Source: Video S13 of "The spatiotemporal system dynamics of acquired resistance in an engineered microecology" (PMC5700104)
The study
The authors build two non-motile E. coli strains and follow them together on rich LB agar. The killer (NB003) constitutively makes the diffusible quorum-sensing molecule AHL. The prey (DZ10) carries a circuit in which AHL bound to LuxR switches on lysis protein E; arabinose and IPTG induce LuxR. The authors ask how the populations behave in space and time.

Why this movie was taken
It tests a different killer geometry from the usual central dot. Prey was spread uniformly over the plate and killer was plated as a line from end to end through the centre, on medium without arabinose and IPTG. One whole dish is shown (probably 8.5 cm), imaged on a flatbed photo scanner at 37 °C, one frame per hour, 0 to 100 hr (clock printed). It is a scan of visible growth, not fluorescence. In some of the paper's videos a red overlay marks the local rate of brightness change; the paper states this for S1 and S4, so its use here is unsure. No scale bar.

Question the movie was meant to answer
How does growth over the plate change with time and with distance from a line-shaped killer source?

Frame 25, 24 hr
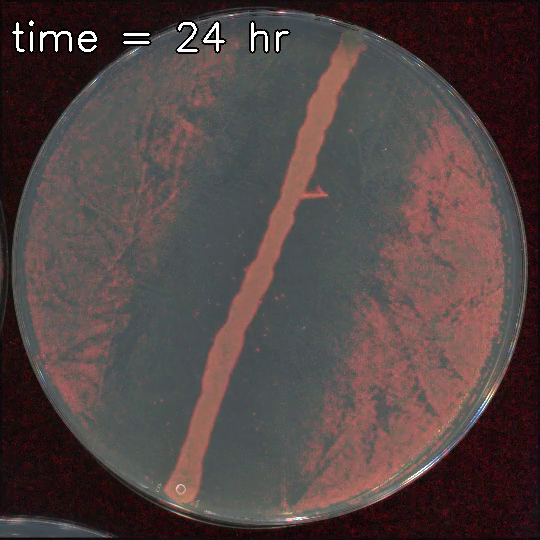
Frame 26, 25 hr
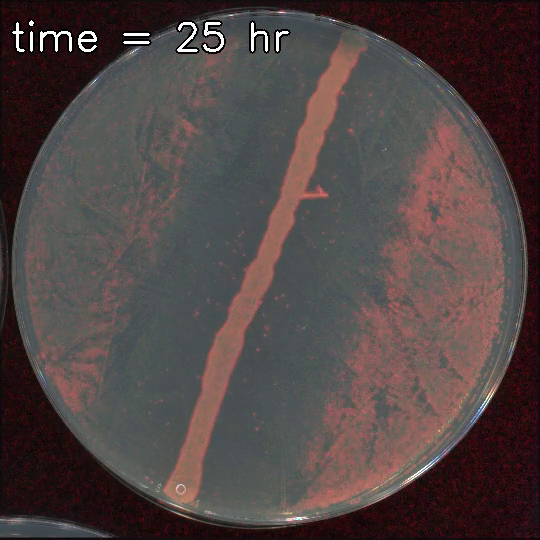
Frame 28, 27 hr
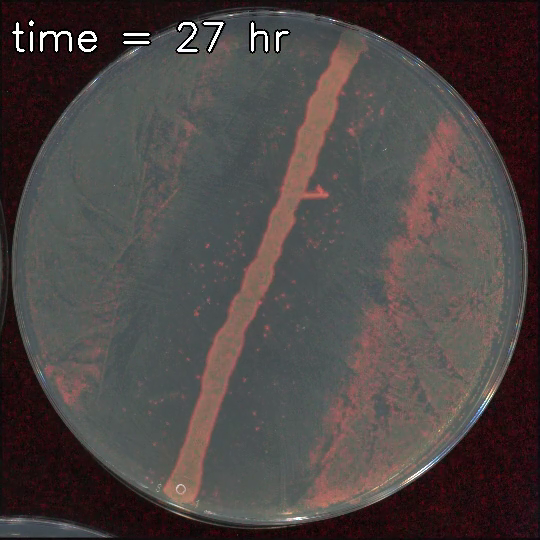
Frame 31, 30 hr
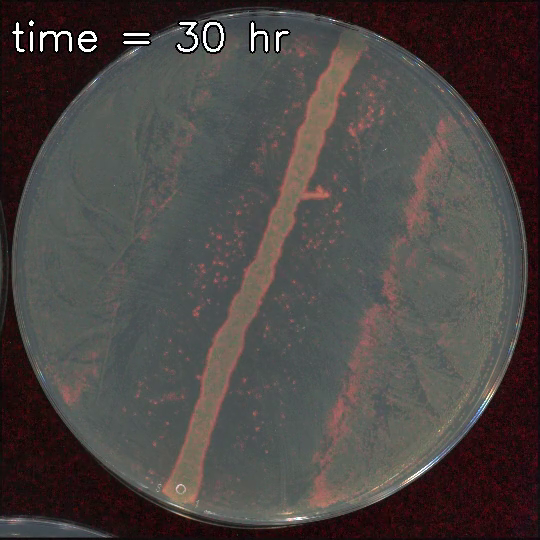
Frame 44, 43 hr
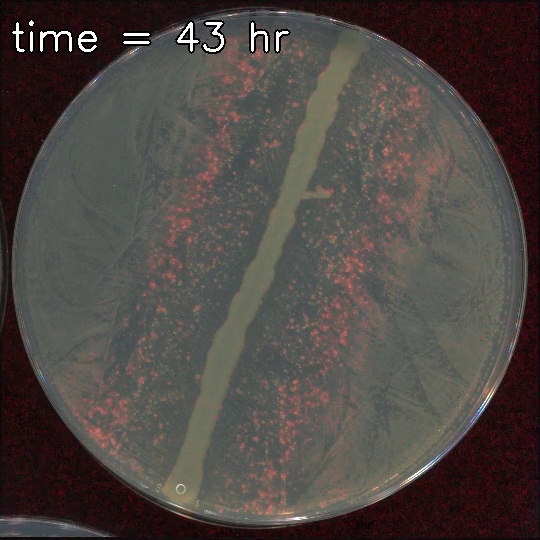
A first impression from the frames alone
Established lawns lose density a few hours after they stop growing, so the loss seems to trail the growth arrest. Seen: the right lawn's interior stops thickening by about 27-28 hr. Curved contours of change appear inside it at 30-31 hr. At 34 hr broad change covers the area just behind the killer-facing margin, where growth had continued until about 31 hr. The scan measurements in the notes give this change as a loss of about a fifth in the interiors and a third at the rims, with the rims last. The overlay alone does not show its sign. Known: protein E blocks cell-wall precursor synthesis and should act on dividing cells, so loss straight after growth stops is unexpected. Inference: entry into stationary phase may itself trigger lysis, through plasmid amplification or a rise in LuxR or E per cell, with AHL already present. The loss would then follow the map of starvation rather than a moving AHL front. Shrinkage or ageing of stationary cells is an alternative, although the notes report no such dip on the prey-only plate.

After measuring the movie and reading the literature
Bacterial lawn thins as a travelling wave
The grown lawn of prey bacteria does lose density at about 30-38 hours, but the loss spreads across the dish as the wave the authors already describe, and it does not follow each patch's growth stop at a fixed delay.

Three tests that would settle cause were not possible: viability, plasmid copy number, and the remaining mutant and sensitive-prey movies (S7, S8, S10). What follows concerns brightness only.

The prey lawns do lose density after they form. In green a dimming band appears behind the right lawn's killer-facing margin at about 30 hr, strongest at 32-34 hr, while the central zone brightens. Bins across the lawns lose about 7-16% of the gained density; a small patch reaches 23%. A third at the rims was not reproduced.

Whether loss trails arrest depends on place. Of 128 patches with a clear drop, 73 had slowed first, mostly in the interior, as the first reader saw. But 55 had not, including 22 of 28 in the right margin, where loss interrupts thickening. Rims lose last although they do not stop last. One strip correlates tightly (rho 0.78), but there the measured stop is partly the loss itself. Across the lawns the correlation is weak or reversed: 0.08 to 0.33 on the right, -0.32 to -0.22 on the left.

Other movies weigh more. With a killer dot (S4) growth stops at 19-23 hr and loss arrives at 43-61 hr as an expanding ring. Prey alone (S5) stops at 18-21 hr and loses at 67-97 hr from a spontaneous spot. Median delays are about 4-5 hr in S13 and 31, 59 and 24 hr in S4, S5 and S9. A fixed delay fails. Loss was seen in 4 of 5 other movies; the E-gene mutant S6 shows only a plate-wide dip, and a second version of that control was uninformative.

The best reading is the authors' travelling wave. That it can start without killer is seen on one plate. Cell death, E as cause and a relay signal are inferred, and one sensitive isolate is listed without a wave. Distance from the killer line is not the rule on the right either (rho 0.04), and a constant front speed is clear only in S4. Starvation may still make cells ready: the same toxin behind the same promoter type lyses dense cultures through plasmid amplification (PMC2912849), though 0.2% glucose, present in these plates, prevented amplification there.

The source paper reports this wave, names S13, pictures the S5 form in Fig. S3, and raises density and growth-phase leakiness. What is left as new is a small measurement: loss time is not a fixed delay from local arrest.

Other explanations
A. Local stationary entry triggers lysis after a fixed delay: about 7%. For: right strip rho 0.78, slope 0.9, lag 3 hr; 73 of 128 patches slowed first; published plasmid amplification with the same toxin. Against: 22 of 28 right-margin patches were still thickening, so 'stop' there is partly made by the loss; median lags 31 hr (S4), 59 hr (S5), 24 hr (S9). A weaker form, in which starvation makes cells ready and a wave triggers them, is not excluded and is part of my preferred reading.
B. A simple front of killer AHL crossing a threshold: about 8%. For: outward order in S4; earlier waves on the killer plates opened than in S5. Against: S5 has a wave without killer; in S13 right, rho with distance from the line is 0.04.
C. Optical, metabolic or ageing change without lysis: about 15%. For: only part of the signal is lost, with recovery; no viability data. Against: sharp travelling band; not seen in S6.
D. Scanner artefact or overlay bleed-through: under 2%. S6 shows a plate-wide dip at 45-48 hr with the dish corner moving oppositely; 1197 of 9932 pixels were flagged there, median 47 hr, against 6682 of 9932 in S9. It does not travel.

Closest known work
PMC5700104 (opened, source): same wave on the same plate, and growth-phase speculation; does not report lag against local arrest.
PMC2912849 (passages opened; Marguet 2010): phage E behind P_luxI lyses dense E. coli without needing luxR, luxI or AHL, attributed to plasmid amplification at stationary entry; solid-phase cells show 'synchronous growth arrest and lysis'; 1% glucose abolished oscillations, and amplification was not seen with 0.2% glucose. Same: toxin, promoter type and the mechanism the first reader proposed. Different: mainly liquid culture, other plasmid, no travelling wave in the passages read. The source plates contain 0.2% glucose, so transfer is uncertain unless the glucose runs out.
PMC11197083 and PMC10250642: abstract openings only, not opened.
Left as new: only the measured mismatch between arrest time and loss time.

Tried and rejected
Time of peak brightness as arrest marker: regrowth moves the peak to 40 hr in margin pixels. Red channel: overlay. Blue channel: shows the band but drifts down in the lawns. Single seed in S13 right: rho 0.36 only. Killer distance as predictor in S13 right: rho 0.04. S6 control after removing the plate median: 2282 of 8863 pixels flagged at 31-41 hr, rho with radius 0.58. I read this as caused by S6's outward growth wave raising the median, since the raw map has no negative ring then; this version of the control is therefore uninformative, and S6 rests on the raw maps. Right-strip rho 0.78 not accepted as support because smoothing and the loss itself help set the 'stop'.

